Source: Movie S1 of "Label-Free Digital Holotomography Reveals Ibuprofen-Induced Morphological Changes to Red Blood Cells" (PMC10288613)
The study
The authors film living human red blood cells from a healthy donor, diluted in PBS and settled on the bottom of a dish at 25 °C, while adding ibuprofen at doses from 0.25 to 3 mM, and measure cell shape and refractive index over time.

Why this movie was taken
It is the lowest dose of the series, 0.25 mM. The dose is taken from the file order and movie list; it is not printed in the frames. 50 µL of ibuprofen in PBS is added to 250 µL of diluted blood about 40 s after filming starts. There is no stain; the grey level should reflect refractive index, which in these cells depends mainly on haemoglobin (brighter is higher). Whether each frame is one slice or a projection is not stated. Single panel, no printed clock. Tomograms were acquired every 2 s for 20 min; about half the frames in the file are repeats. Scale bar 10 µm; field about 90 µm wide.

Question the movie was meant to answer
Does the shape or surface of the red blood cells change after this dose is added, when, and what state are they in at the end?

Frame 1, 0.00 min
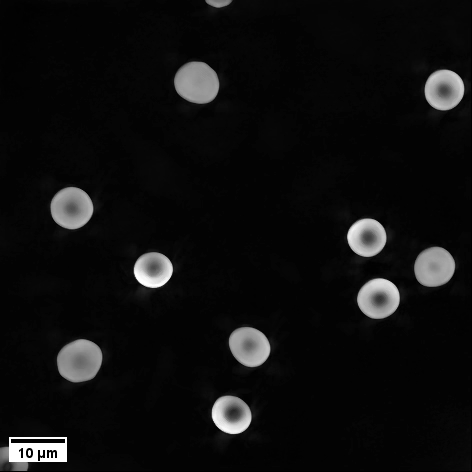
These human red cells are bags of concentrated haemoglobin with no nucleus or organelles, so their shape is set by the surface: a lipid bilayer anchored to an elastic spectrin-actin network. Having more membrane than their volume needs, they can hold a biconcave disc and deform through capillaries. That shape is sensitive to the area balance between the two bilayer leaflets. In other work, anionic amphipaths push cells toward spiky echinocytes and cationic ones favour cup-shaped stomatocytes [PMC6474605], which is usually explained by expansion of the outer or the inner leaflet. Ibuprofen, mostly anionic at PBS pH, could act the first way; the movie tests whether a low dose is enough.

No drug has been added yet, so this is the baseline. The ten complete cells are separate discocytes, about 6.5–7.7 µm across, with smooth edges and no spicules. Most keep a central dimple, where the haemoglobin layer is thinnest and the signal drops. They already differ: the narrower cells have deep dimples and bright rims, while two or three broader ones look nearly uniform and a few are slightly oval or angular. This probably reflects differences in haemoglobin concentration, thickness, tilt or height relative to the imaged plane, so each cell is best compared with itself. Albumin-free PBS and contact with the dish can also crenate red cells, which matters for any later change.

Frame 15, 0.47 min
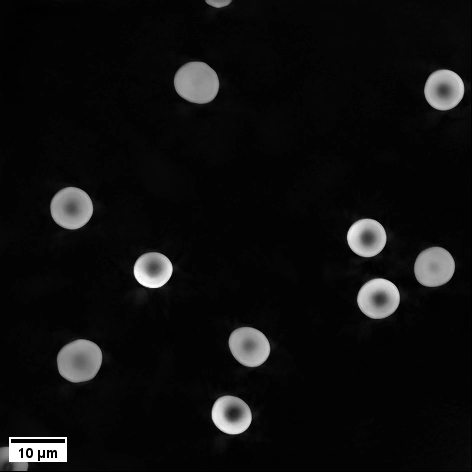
The red cells hold a steady resting shape through this half minute, which by the labelled time (about 28 s) still falls before the ibuprofen goes in at about 40 s. All ten complete cells keep their outline, smooth edge and position. The deeply dimpled cells stay dimpled, and the flatter, slightly angular ones stay as they were.

This steadiness says the differences between cells are lasting features of each cell or of how it sits, not passing fluctuations. The cells do not drift or turn, so they are probably settled and loosely held by the dish. Bilayer and spectrin network appear to be in mechanical balance, and the unchanged haemoglobin signal gives no hint of swelling, shrinkage or leakage. PBS and dish contact cause no visible crenation on this time scale, although 28 s is too short to rule out a slower effect over the 20 min.

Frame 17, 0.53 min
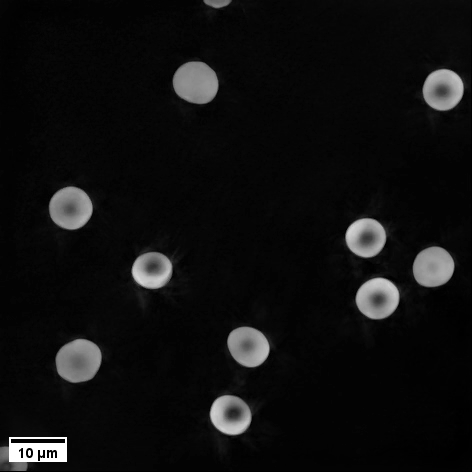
The red cells show no clear shape response yet: all ten stay smooth discocytes without spicules, and the dimpled cells keep dimples as deep as before. What changes does so in one step, in every cell at once. Over 4 s the cells shift together by about 0.2 µm, and their haemoglobin-rich rims dim, most clearly in the brightest, deeply dimpled cells. They also look 1–3% wider, the deeply dimpled cells more than the flat ones.

The shared shift points to a disturbance of the dish, probably with a small change in focus or reconstruction, so the dimmer rims are not good evidence of swelling or haemoglobin loss. The pipetting itself could be the cause: the label reads about 32 s, but the stated 40 s is approximate. Because the widening is graded by cell type, the first trace of a membrane response cannot be excluded, although it should be small before the drug has mixed in. The cells barely move relative to one another, which suggests they are held by the dish.

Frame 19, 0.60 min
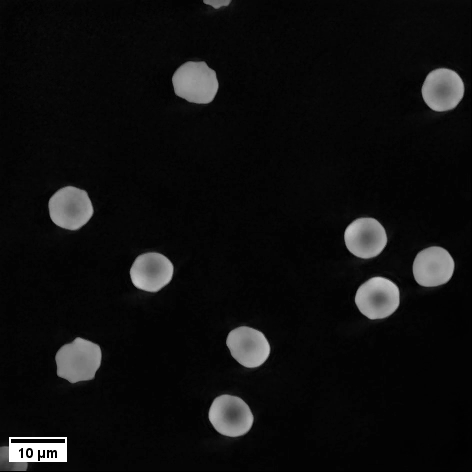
The red cells flatten and begin to crenate within about 4 s. The main change is in the deeply dimpled cells: their dimples turn from deep to shallow, their rims dim and their outlines widen by a further 2–6%, reaching about 5–10% above their starting width, while the flat cells gain under 1% in this step. The two broad, flatter cells instead raise blunt corners with shallow hollows between them, and several others gain slight facets. The small, nearly uniform cell beside the close pair stays almost smooth.

Because cells of different starting shape respond differently, a membrane response fits better than a dish movement or focus change. In a three-dimensional rendering from the same study that appears to show the upper cell of the pair, the pit in the cell surface also nearly disappears at this time. The previous step was therefore probably the addition itself, slightly before the nominal 40 s. Ibuprofen may be expanding the outer leaflet, which would first push deep dimples outward into a flatter disc and then bulge the rim against the spectrin network. Cells that were already flat would crenate first, as seen. Slight water entry could also open the dimples. Before mixing is complete, cells could briefly meet more than the final 0.25 mM, and flow, pH or salt could contribute, since this movie has no PBS-only control.

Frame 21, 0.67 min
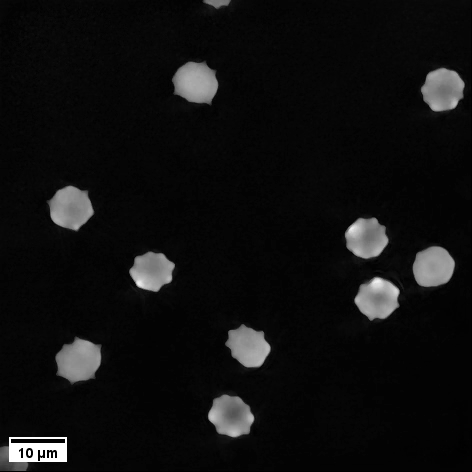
The red cells now crenate almost as a population: within 4 s, nine of the ten complete cells have become clearly scalloped or spiky. The broad, flat cells that began first sharpen their blunt corners into pointed spicules, while the dimpled cells raise about six to ten bumps, roughly 2–4 µm apart. The flat cells were therefore earlier rather than the only strong responders. The small, uniform cell beside the close pair lags, with only faint facets.

Regular bumps are expected when an expanding outer leaflet buckles against the spectrin network, whose elasticity limits their size. Such speed suits an amphipath entering the bilayer directly, though local pH or salt changes remain possible. Dimples fade further and haemoglobin gathers in uneven patches near the rim, probably as the cell's thickness is redistributed. Widths fall by only about 1–3%, so there is no clear sign of shrinkage. In the oval cell, spicules crowd one side, so the response is uneven even within a cell.

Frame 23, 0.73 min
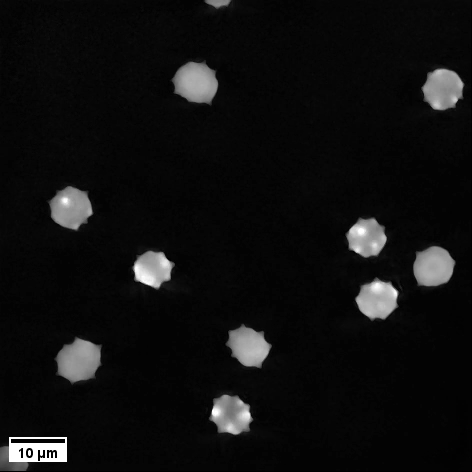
The red cells move from scalloped discs toward true echinocytes, and the response now includes all ten: the lagging small cell raises its first few points. In the dimpled cells, blunt bumps sharpen into spicules, and bright haemoglobin-rich spots appear inside the outline, most clearly in the lowest cell, where they surround what remains of the dimple. These are probably bumps rising on the cell faces, so the curvature is no longer confined to the rim.

These cells also narrow by about 4–8%, which fits a disc drawing in and thickening as its membrane is taken up into spicules. The leftmost cell, which began with a shallower dimple, joins them: it gains a single bright spot and narrows by about 4%. The brighter signal could come from thickening or from some water loss, and the frames cannot separate them.

The broad, flat cells keep their width and existing spicules. Firmer dish contact may hold their outline. The oval cell now sprouts points on its formerly smooth side, so its asymmetry was partly a delay.

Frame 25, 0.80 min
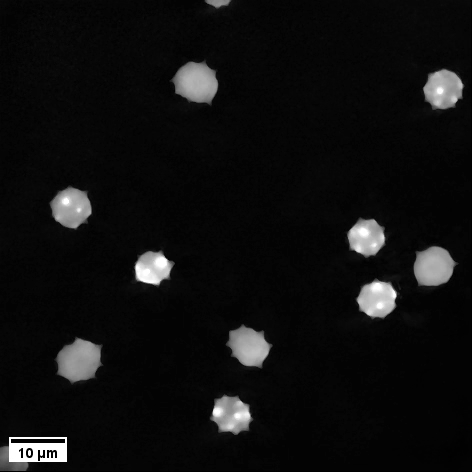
The red cells now split into two courses. Six cells, the formerly dimpled ones, progress from crenated discs toward rounder echinocytes with spicules over their faces. Diffuse haemoglobin-rich patches condense into compact bright spots, probably bumps seen end-on. The cell at the far edge gains one near its centre, the lowest cell gains one about 1 µm from its centre, inside its rim patches, and the leftmost cell gains a second, so curvature appears to be spreading from rim to face. All six narrow by roughly another 4–5%. This fits continued outer-leaflet expansion, with the disc drawing in and thickening, although some water loss remains possible.

The other four cells keep smooth, uniform faces and nearly constant width, with points only at the rim; dish adhesion may be holding them flat. The lagging small cell sharpens one point, and its dimple is now barely detectable.

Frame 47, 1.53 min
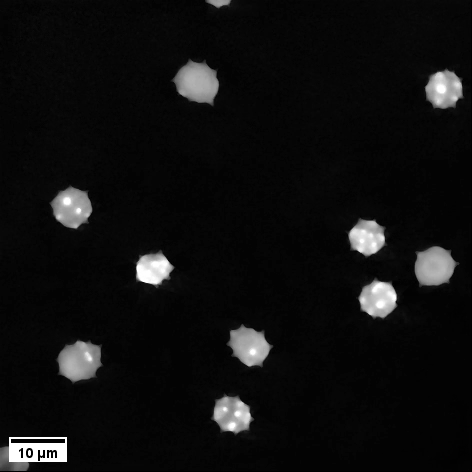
The red cells have gone from fast crenation to slow refinement. Over about 44 s none returns to a disc, and most rim spicules keep their places. This persistence gives no support to crenation as a brief response to unmixed drug, though mixing may be incomplete.

Two of the four flat-faced cells now raise bumps on their faces. The broad one gains a haemoglobin-rich spot within about 8 s, which later lengthens and may be dividing. In the oval cell, a spot forms by about 1.3 min. Dish adhesion may therefore delay this step rather than block it. The third broad cell adds only a rim point, and the lagging small cell keeps its very faint central dimple.

Among the rounder echinocytes, the upper cell of the close pair replaces large patches with several smaller spots, and a rim patch in the lowest cell becomes a compact spot about 1.4 µm further in. Probably the bilayer and spectrin network are redistributing curvature into finer spicules. These cells narrow by at most another 5%, mostly in the first 10–20 s, so drawing in is almost complete.

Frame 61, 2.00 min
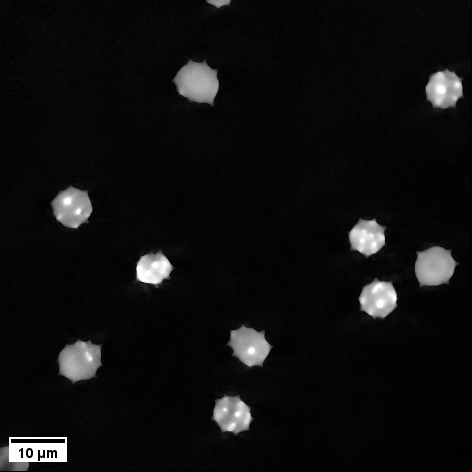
The red cells have reached a near-plateau: over these 28 s all ten stay echinocytes, keeping their width and nearly every rim spicule, with neither a return toward discs nor a clear advance to smooth spheres. The face bumps also hold their places. The oval cell keeps its single haemoglobin-rich spot, and the lowest cell keeps its main spots, with only small changes in sharpness that are close to frame-to-frame flicker. In the broad cell, the elongated spot is still not clearly two, so the division I suggested remains unconfirmed.

After a change that took seconds, this stability suggests that outer-leaflet expansion and spectrin elasticity are again nearly balanced, probably because ibuprofen has largely finished partitioning into the bilayer. Slow exchange could continue unseen. The third broad cell and the lagging small cell still have spot-free faces, so the population settles at different stages rather than converging. Retained haemoglobin signal gives no sign of lysis.

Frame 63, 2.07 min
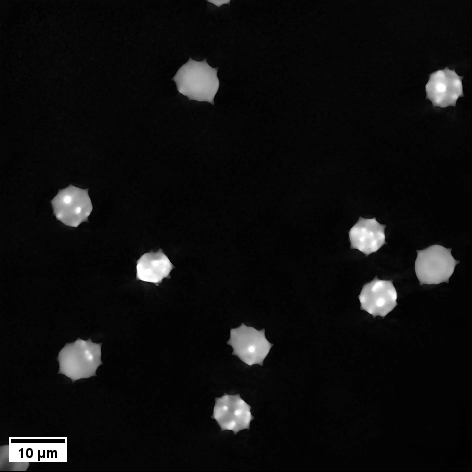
The red cells hold the echinocyte plateau over these 4 s. All ten keep their outline, width and rim spicules, and the face bumps stay in place on each cell, including the oval cell's single haemoglobin-rich spot. In the broad cell, the elongated spot now looks more like two adjacent bumps, but the difference is small and a slight focus change could produce it.

The one clear change is a common shift of every cell by about 0.25 µm, with no new spicules and no movement relative to one another. This is a displacement of the dish or image, not a membrane response, and the crenated cells probably remain held by the dish.

A shift of this size leaves widths and haemoglobin signal unchanged. The dimming and widening that accompanied the shift at 0.53 min therefore need more than a small sideways displacement, which fits the pipetting, with its flow and possible focus change, or the first trace of the drug response. The crenation that followed within seconds still places the drug's arrival near that time.

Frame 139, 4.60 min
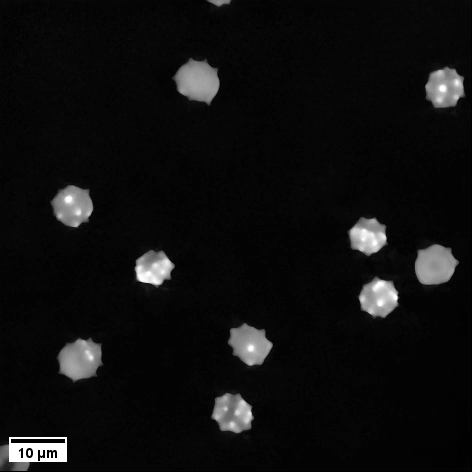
The red cells begin a slow, partial easing of crenation, though all ten are still echinocytes. The rounder, formerly dimpled cells widen by roughly 1–6% and their spicules grow blunter. The brightest cell dims unevenly, mainly after about 3.3 min, and by 4.6 min the lowest cell shows a darker hollow between its face bumps, as if both are flattening. The flat-faced cells gain only about 1–2% in width, but the oval cell's paired points on one side merge into a blunt corner, and the lagging small cell loses sharpness at several points.

Because these changes differ between cells, focus drift alone is unlikely, although it may soften the spots. Outer-leaflet excess may be falling as some ibuprofen crosses to the inner leaflet, or as mixing lowers its local concentration; slight water gain is another possibility. The plateau was therefore not a settled end state, and a contribution from briefly unmixed drug is again plausible.

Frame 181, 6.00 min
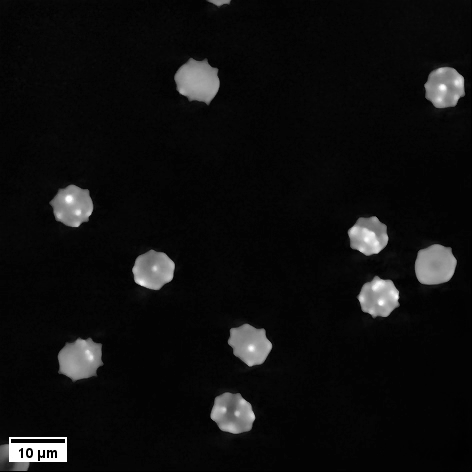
The red cells continue to reverse crenation, each at its own pace. The formerly brightest cell goes furthest, as its crowded face bumps disappear over about a minute, leaving one near the centre and a small patch at the rim. It also widens by roughly 11%, dims and becomes a rounded, softly faceted disc. The lowest cell widens by about 6%, its dark hollow broadens and its spicules shrink to low lobes. The cell at the far edge blunts too, while the upper cell of the close pair widens by about 5% but clears bumps from only one half.

The direction is opposite to the onset, but it takes minutes rather than seconds, so outer-leaflet excess is probably draining slowly, perhaps by ibuprofen crossing to the inner leaflet, while spectrin pulls the surface back. Dimming with widening fits a cell spreading thinner, though some water gain is possible. Continued recovery argues against progressive crenation by PBS or the dish.

The flat-faced cells lag: the lagging small cell and the top broad cell each lose a point, while the broad cell with paired bumps barely changes. Dish adhesion may pin their spicules.

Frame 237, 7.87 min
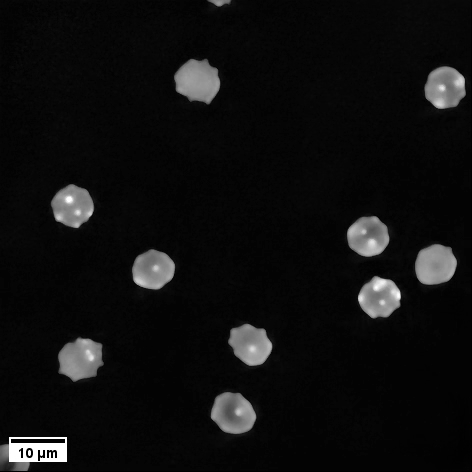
The red cells keep returning toward discs, losing their bumps one or a few at a time. The lowest cell loses one of its two inner bumps within about 20 s, then holds the other beside a broad, reopened dimple as its rim becomes almost smooth. The upper cell of the close pair had cleared only one half. Its remaining patches now shrink, mostly after 6.9 min, to two separate bumps as it widens by about 6% and rounds. That half was therefore delayed, not fixed.

In these cells the rim smooths before the last face bumps go, so recovery does not simply run the onset backward, when rim points came first. As outer-leaflet excess falls, the remaining curvature may collect in a few longer-lived bumps while spectrin flattens the rest. The leftmost cell also loses its sharp rim spicules but keeps two strong face bumps and some low patches near the rim.

The lower cell of the pair and the cell at the far edge follow more slowly. The oval cell loses its lowest point, but the two broad cells keep most rim spicules, consistent with dish pinning.

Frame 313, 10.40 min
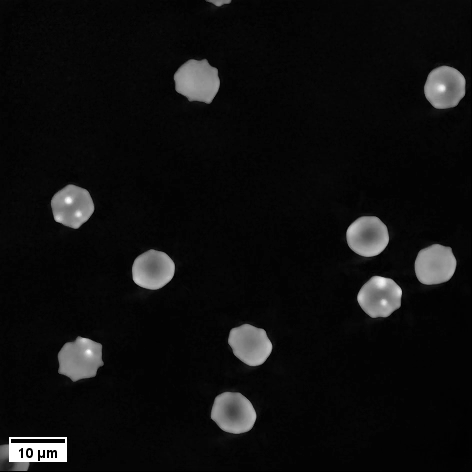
The red cells now complete the return to discs in part of the population. Three become dimpled discocytes as each loses its last face bumps: the upper cell of the close pair by about 8.6 min, the formerly brightest by 9.1 min and the lowest by about 9.9 min. These bumps do not fade exactly in place. In the three cells each last one moves outward by about 0.3–0.5 µm, then flattens into the rim within tens of seconds, leaving a smooth rim and thinner centre. They therefore look metastable: below some level of outer-leaflet excess, the reopening dimple may displace a bump toward the more curved rim, where spectrin and bending elasticity flatten it. The recovered dimples argue against marked swelling or lysis.

The cell at the far edge clears its rim patches but keeps one bump near its centre. The lower cell of the pair appears to merge two bumps, and the broad cell's pair becomes one, while the leftmost cell keeps both main spots.

The oval cell loses its face bump by about 8.4 min but keeps rim points, so rim-first recovery is not universal. Like the top broad cell's persistent spicules, this fits pinning at the dish.

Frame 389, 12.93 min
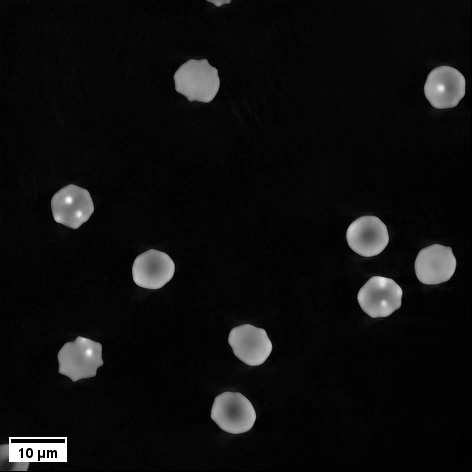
The red cells' recovery slows sharply, and over these 2.5 min no cell passes from one shape class to another. The three recovered discocytes keep smooth rims and dimples, neither crenating again nor becoming cups. Outer-leaflet excess is therefore probably falling much more slowly, perhaps as ibuprofen approaches balance across the bilayer.

What remains is gradual smoothing. The top broad cell's lower corner rounds off, so any pinning at the dish yields slowly. The oval cell's rim hollows become shallower, and the lower cell of the close pair softens its outline.

Face bumps persist: the leftmost cell keeps its two main ones, the cell at the far edge its central one, and the broad cell its bump beside a spicule-lined rim. Because several of these are rounder cells rather than flat-faced ones, dish pinning alone cannot explain the lag. Cells probably differ in membrane area, volume or spectrin stiffness, and so in the leaflet imbalance at which a bump collapses. Steady widths and retained haemoglobin signal give no sign of swelling or lysis.

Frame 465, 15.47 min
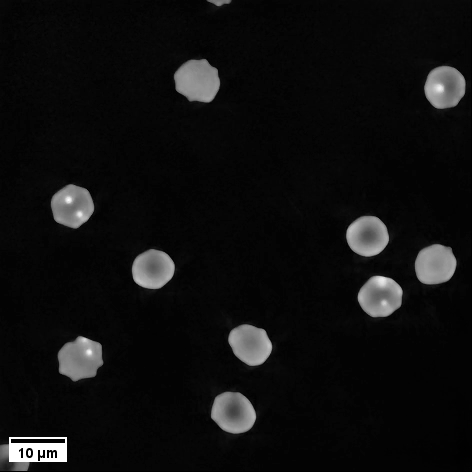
The red cells hold a mixed state that still eases slowly: over these 2.5 min no cell changes shape class, and none crenates again or turns cup-shaped, but the leftmost cell loses one more bump. This was a low third bump near its rim, which fades between about 13 and 13.5 min and leaves a plain faceted edge. The cell's two main face bumps remain. The three recovered discocytes keep smooth rims and dimples, the lower cell of the close pair holds its inner bump and rim patch, and the broad cell keeps its bump and spicules. The top broad cell and the lagging small cell also retain rim points. At the far edge, the single bump sits slightly further from the cell's centre than before, which suggests a slow outward drift.

Recovery has therefore slowed greatly without stopping, probably because ibuprofen is close to balance across the bilayer, leaving a small outer-leaflet excess. Some cells can flatten under that excess, while others keep a few bumps, perhaps because their spectrin stiffness, membrane area or dish contact differs. The bumps could also be trapped metastable shapes that would persist without much excess. Steady widths and haemoglobin signal still give no sign of swelling or lysis.

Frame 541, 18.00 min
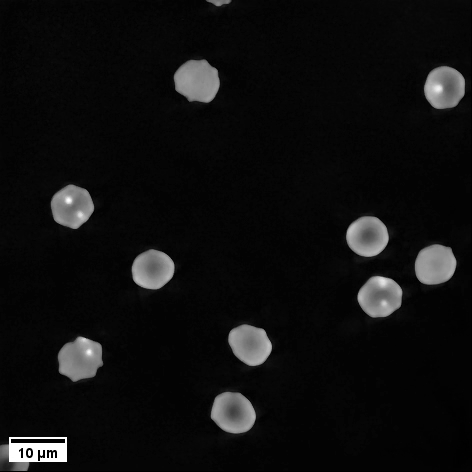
The red cells stay in the same shape classes for another 2.5 min. The three recovered discocytes keep their dimples and smooth rims. The leftmost cell keeps two face bumps, the cell at the far edge one, and the lower cell of the close pair its inner bump and rim patch. The broad cell keeps its bump and spicules, and the top broad cell and the lagging small cell keep their rim points. Any further softening of the oval cell is within flicker.

The bumps are not entirely still. In the leftmost cell the weaker of the two moves about 0.2 µm outward while the stronger stays put, and the far-edge bump also edges outward, now about 0.9 µm from that cell's centre. The broad cell's bump, next to its spicule-lined rim, does not move. Slow drift toward the rim suggests that the surfaces of the rounder cells are still relaxing, even though no bump is lost. The frames cannot separate a small ibuprofen-maintained excess from trapped shapes, or from a mild PBS or dish effect in susceptible cells. Steady widths and haemoglobin signal again give no sign of swelling or lysis.

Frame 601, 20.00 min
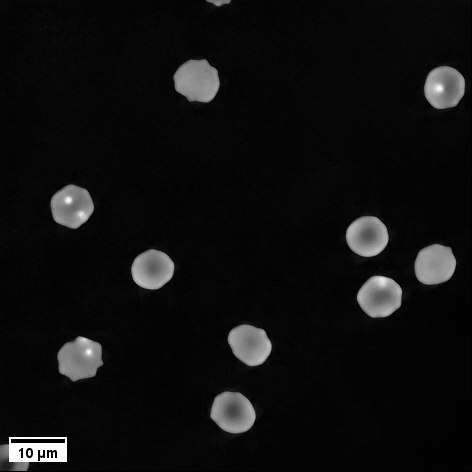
The red cells are still slowly recovering at the end: the lower cell of the close pair loses its inner bump. The bump holds until about 19.3 min, weakens by 19.7 min and is gone by 20 min, blending toward the rim as it fades and leaving a dimple-like thinner centre, a rim patch and a faceted outline. Outer-leaflet excess may still be draining, or a trapped bump may have escaped by thermal fluctuation; its collapse over tens of seconds, after minutes of holding, matches the earlier losses.

The other nine cells hold their shapes, although the leftmost cell's weaker bump now lies close to the rim. The film therefore ends with three smooth, dimpled discocytes and seven cells keeping a few bumps, rim points or facets, far milder than the crenation at 1–2 min. At this dose the response is fast, shared and largely but unevenly reversible, with no visible lysis. Without a PBS-only control, ibuprofen remains the probable rather than proven cause.

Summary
Red cell shape is set by a bilayer anchored to elastic spectrin. In other work, anionic amphipaths make cells crenate [PMC6474605], probably by expanding the outer leaflet. Here ten smooth discocytes held their shape until about 0.5 min, then changed within seconds of the probable addition. By 0.60 min deeply dimpled cells had flattened and widened by about 5–10%, while flatter cells raised the first corners. Nine cells were scalloped or spiky at 0.67 min, and all ten responded by 0.73 min. Formerly dimpled cells then narrowed and raised face bumps, while flatter cells stayed broad, with mainly rim spicules. A plateau at about 1.5–2 min gave way to slow recovery, visible by 4.6 min. Bumps disappeared singly or a few at a time, several after moving outward, and three cells were dimpled discs again by 10 min. Later changes were small: one cell lost a rim bump at about 13 min and another its inner bump at 19.3–20 min. Outer-leaflet expansion by ibuprofen, then drug redistribution across the bilayer or dilution by mixing, probably explains this course, but neither drug nor leaflets were observed. No cell visibly lysed.

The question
Yes, shape and surface change. Flattening and the first facets appear at 0.60 min, after smooth discs at 0.00–0.53 min; crenation is nearly general at 0.67 min and fully developed by about 1.5–2.07 min. It is transient in part of the population: frames at 10.40 and 20.00 min show three smooth, dimpled discocytes. The other seven end with a few bumps, rim points or facets, far milder than at 2 min; the leftmost cell and the broad cell that had paired bumps remain clearly altered. The movie answers clearly whether and when change occurs, and what the end state is. It answers only partly whether ibuprofen is the cause, because it has no PBS-only control and addition time and mixing are uncertain. A companion movie at 3 mM helps: the cells there also flatten first, but then contract into compact, bright, finely bumped shapes, and none returns to a dimpled disc by 20 min. Such dose dependence supports a drug effect over pipetting or dish contact alone.

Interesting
1. Lasting bumps creep outward before they vanish. In recovering cells the last bump moves about 0.3–0.5 µm toward the rim, then flattens into it within tens of seconds. The leftmost cell's weaker bump and the far-edge cell's bump also moved outward by 20 min, while the leftmost cell's stronger bump and the broad cell's bump barely moved. The movement is clear, the mechanism a guess: a reopening dimple may displace the bumps. Spectrin labelling would show whether they slide over the network or carry it along.

2. Recovered discs are not restored to their starting shape: all three end roughly 6–9% wider than before the drug, with dimmer rims and shallower dimples, while the broad, flat cells change by about 1%. Most of this difference was already present at 0.60 min, before spicules, so these cells seem to return to the flattened state that preceded crenation. This could mean a remaining outer-leaflet excess, water gain or spreading. Confidence is moderate; three-dimensional volume and haemoglobin mass, with a PBS control and washout, would decide.

3. Starting shape may predict the course: two broad, flat cells crenated first and kept rim points, while all three fully recovered cells began deeply dimpled and had first to flatten. Two other deeply dimpled cells kept features, so confidence is low. Many cells, sorted by density (age) and compared on non-adhesive dishes, would separate membrane properties from dish contact.

